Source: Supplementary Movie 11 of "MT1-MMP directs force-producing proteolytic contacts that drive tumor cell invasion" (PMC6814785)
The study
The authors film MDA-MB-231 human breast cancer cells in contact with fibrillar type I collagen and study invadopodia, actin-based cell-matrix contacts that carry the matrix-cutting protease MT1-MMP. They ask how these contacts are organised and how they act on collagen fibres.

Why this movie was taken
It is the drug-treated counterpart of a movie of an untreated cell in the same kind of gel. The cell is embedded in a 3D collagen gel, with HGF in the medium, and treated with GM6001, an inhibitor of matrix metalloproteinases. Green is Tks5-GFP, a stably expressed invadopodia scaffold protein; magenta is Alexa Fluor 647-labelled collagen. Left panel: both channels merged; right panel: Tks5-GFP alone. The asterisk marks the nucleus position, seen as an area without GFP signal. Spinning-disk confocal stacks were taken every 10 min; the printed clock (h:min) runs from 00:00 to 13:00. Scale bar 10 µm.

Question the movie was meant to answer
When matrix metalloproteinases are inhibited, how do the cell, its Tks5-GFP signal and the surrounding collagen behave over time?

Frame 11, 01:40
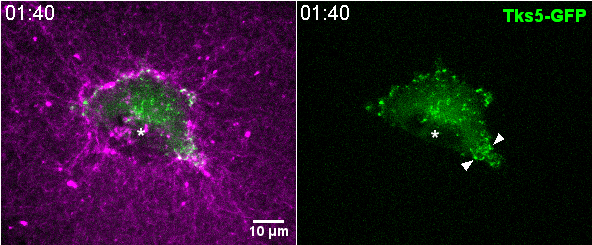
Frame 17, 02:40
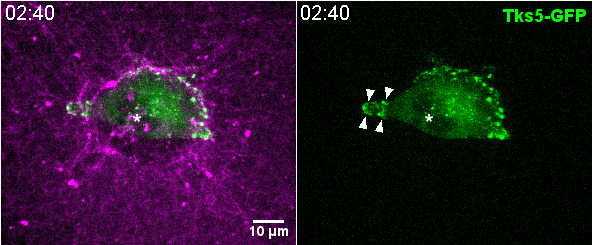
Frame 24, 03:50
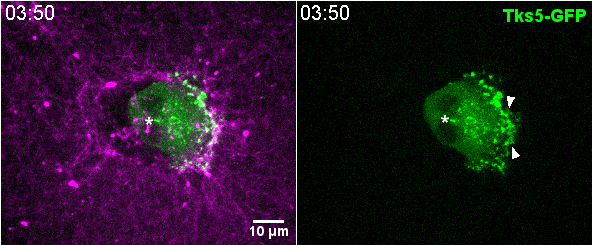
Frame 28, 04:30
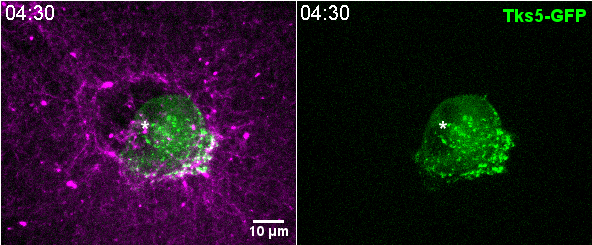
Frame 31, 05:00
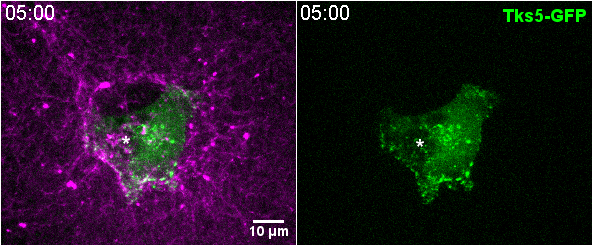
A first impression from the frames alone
The cell reuses a small set of exits for hours and does not probe the wall at random. Seen: protrusions recur within a few micrometres of earlier ones. The upper side exit is occupied around 05:10-05:30, 07:20-09:10 and 10:00-12:10. The lower side corner used at 01:40-02:10 is used again at 05:50-06:00. The basal tip returns from 05:10 to 13:00. Long stretches of wall between these sites get dots but few arms. Inference: the uncut gel may offer only a few penetrable pores, so with proteolysis off the cell is restricted to a fixed map. Alternatively, retained tethers or modified fibres at used sites could act as a memory. Chance revisiting in a small pocket has not been excluded.

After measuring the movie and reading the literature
Trapped cancer cell re-extends arms at earlier sites
One breast cancer cell, held in a collagen pocket for 13 hours with its matrix-cutting enzymes blocked, repeatedly withdrew arms and later pushed new ones out near earlier ones (8 of 16 clear new starts lay within 5 micrometres), but strict tests could not separate this from a cell refilling a small angular pocket, and no collagen memory was shown.

What speaks against the claim comes first. Of 16 clear new arm starts in this one cell, 8 lie within 5 µm of an earlier tip. Nulls that place arms along the pocket wall expect 36-40%, so the excess is not significant (p=0.16-0.26). And among places the cell had left, denser collagen did not predict return (rho -0.36, p=0.88). Neither 'not random' nor 'memory' is established.

The movie follows an MDA-MB-231 cell in collagen with matrix metalloproteinases inhibited. It stays in one pocket for 13 h, sending out Tks5-rich arms that come back. The field is stable to a pixel, so I segmented every frame and made the suggested kymograph. Arms fall in about six bands. Returns after complete withdrawal are plain to see: the right arm came out three times with median tips within about 3 µm, though the edge had fallen to 5 µm from the centre; the left arm came back to within a micrometre. Yet the base exit opens only at frame 29 and later moves, the lower right is left for six hours, and a top site was missed. It is not a small fixed map.

A looser test by position along the wall favours reuse: 68% of 25 episodes against 40-48% expected (p<=0.0025). It tolerates shorter gaps and so counts some persistence. I read the recurrence as real and its excess over pocket geometry as undecided.

As to cause, the simplest account is a cell refilling an uneven pocket. Starting collagen and outline did not predict the exits, but 3D pores cannot be measured here. Vacated footprints were denser than unvisited collagen at 2 of 4 sites (right 1.43x, base 1.32x; controls 1.01, 0.96), while lower right and left showed no clear rise and were re-entered all the same. Arms mark the gel at some sites; that marks guide later arms is unsupported.

The paper says short protrusions formed in different regions and quickly regressed; Fig. 8b stops at 03:10, and Fig. 6 concerns a thin layer. Reuse is not mentioned. PMC6175826 already reports protrusion-retraction cycles and lasting densification in MDA-MB-231 gels. What remains new is small: site-by-site return in fibrillar collagen, one cell. Deciding it needs many GM6001-treated cells, pore imaging before the first arm, and relaxing or cutting a used site before a return.

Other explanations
1. Mechanical memory left in the collagen, about 22%. For: in vacated arm footprints collagen rose above unvisited controls at 2 of 4 sites tested: right 1.43x (46 controls 1.01 +/- 0.05) and 1.42x (5 controls 1.11 +/- 0.10), base 1.32x (7 controls 0.96 +/- 0.07). Against: lower right 1.07x lies inside its control range (0.86-1.12) and left rose 1.05x with no valid control, yet both were re-entered. The test the claim needs, whether collagen gain predicts return among vacated sectors, came out against it: rho -0.36, p=0.88 (42 sector-times, 9-frame horizon), and -0.34, p=0.83 (37, 15-frame horizon); gain 1.28 in returned, 1.42 in not returned. Denser collagen may thus be a by-product.
2. Pre-existing pores or weak points, about 15%. 3D pores before probing cannot be measured in this movie. Crude stand-ins, first-frame collagen intensity and radial alignment, predict nothing.
3. Intracellular memory or fixed polarity, about 5%: no adhesion marker; edges withdraw to 4-5 µm of the centre.
4. Chance, about 8%: rejected for uniform placement, not for placement along the pocket wall.
5. Drift, repeated frames, bleaching: rejected as cause of recurrence.

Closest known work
PMC6175826 (opened), nearest: MDA-MB-231 in plastic gels, with and without GM6001, oscillatory protrusion-retraction cycles, and matrix densified around protrusions staying so after retraction. Same: aborted cycles and lasting densification. Left as new: only that several sites around one stalled cell in fibrillar collagen are re-entered in turn over 13 h, in one cell.
PMC8257581 (opened): MDCK cells return to visited ground through footprints on 1D/2D patterns; whole-cell paths, not arms.
PMC13365295 (opened): simulation in which repeated retractions remodel fibres and polarise the cell; a model, no revisit data in passages read.
PMC4589685 (opened): HT-1080 protrusions keep the original axis over 12 h at low collagen density; no site reuse in passages read.
PMC6015082 (opened): same lab, GM6001 slows invasion in small-pore gel; no revisit in passages read.
PMC6472805 (abstract only): cell forces cause irreversible collagen accumulation.

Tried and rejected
Two looser segmentations. First episode test crashed, redone in a check. First-frame collagen brightness, radial alignment, outline radius as predictors: none significant. Open tunnel left by an arm: not seen, the vacated base is brighter. Permanent fixed map: lower right abandoned f38-74, base new at f29 and drifting. Strict tip test against five near-wall or pocket-shaped nulls: not significant. Collagen gain as predictor of return among vacated sectors: not supported, sign opposite; this lowered the memory explanation from my first choice.

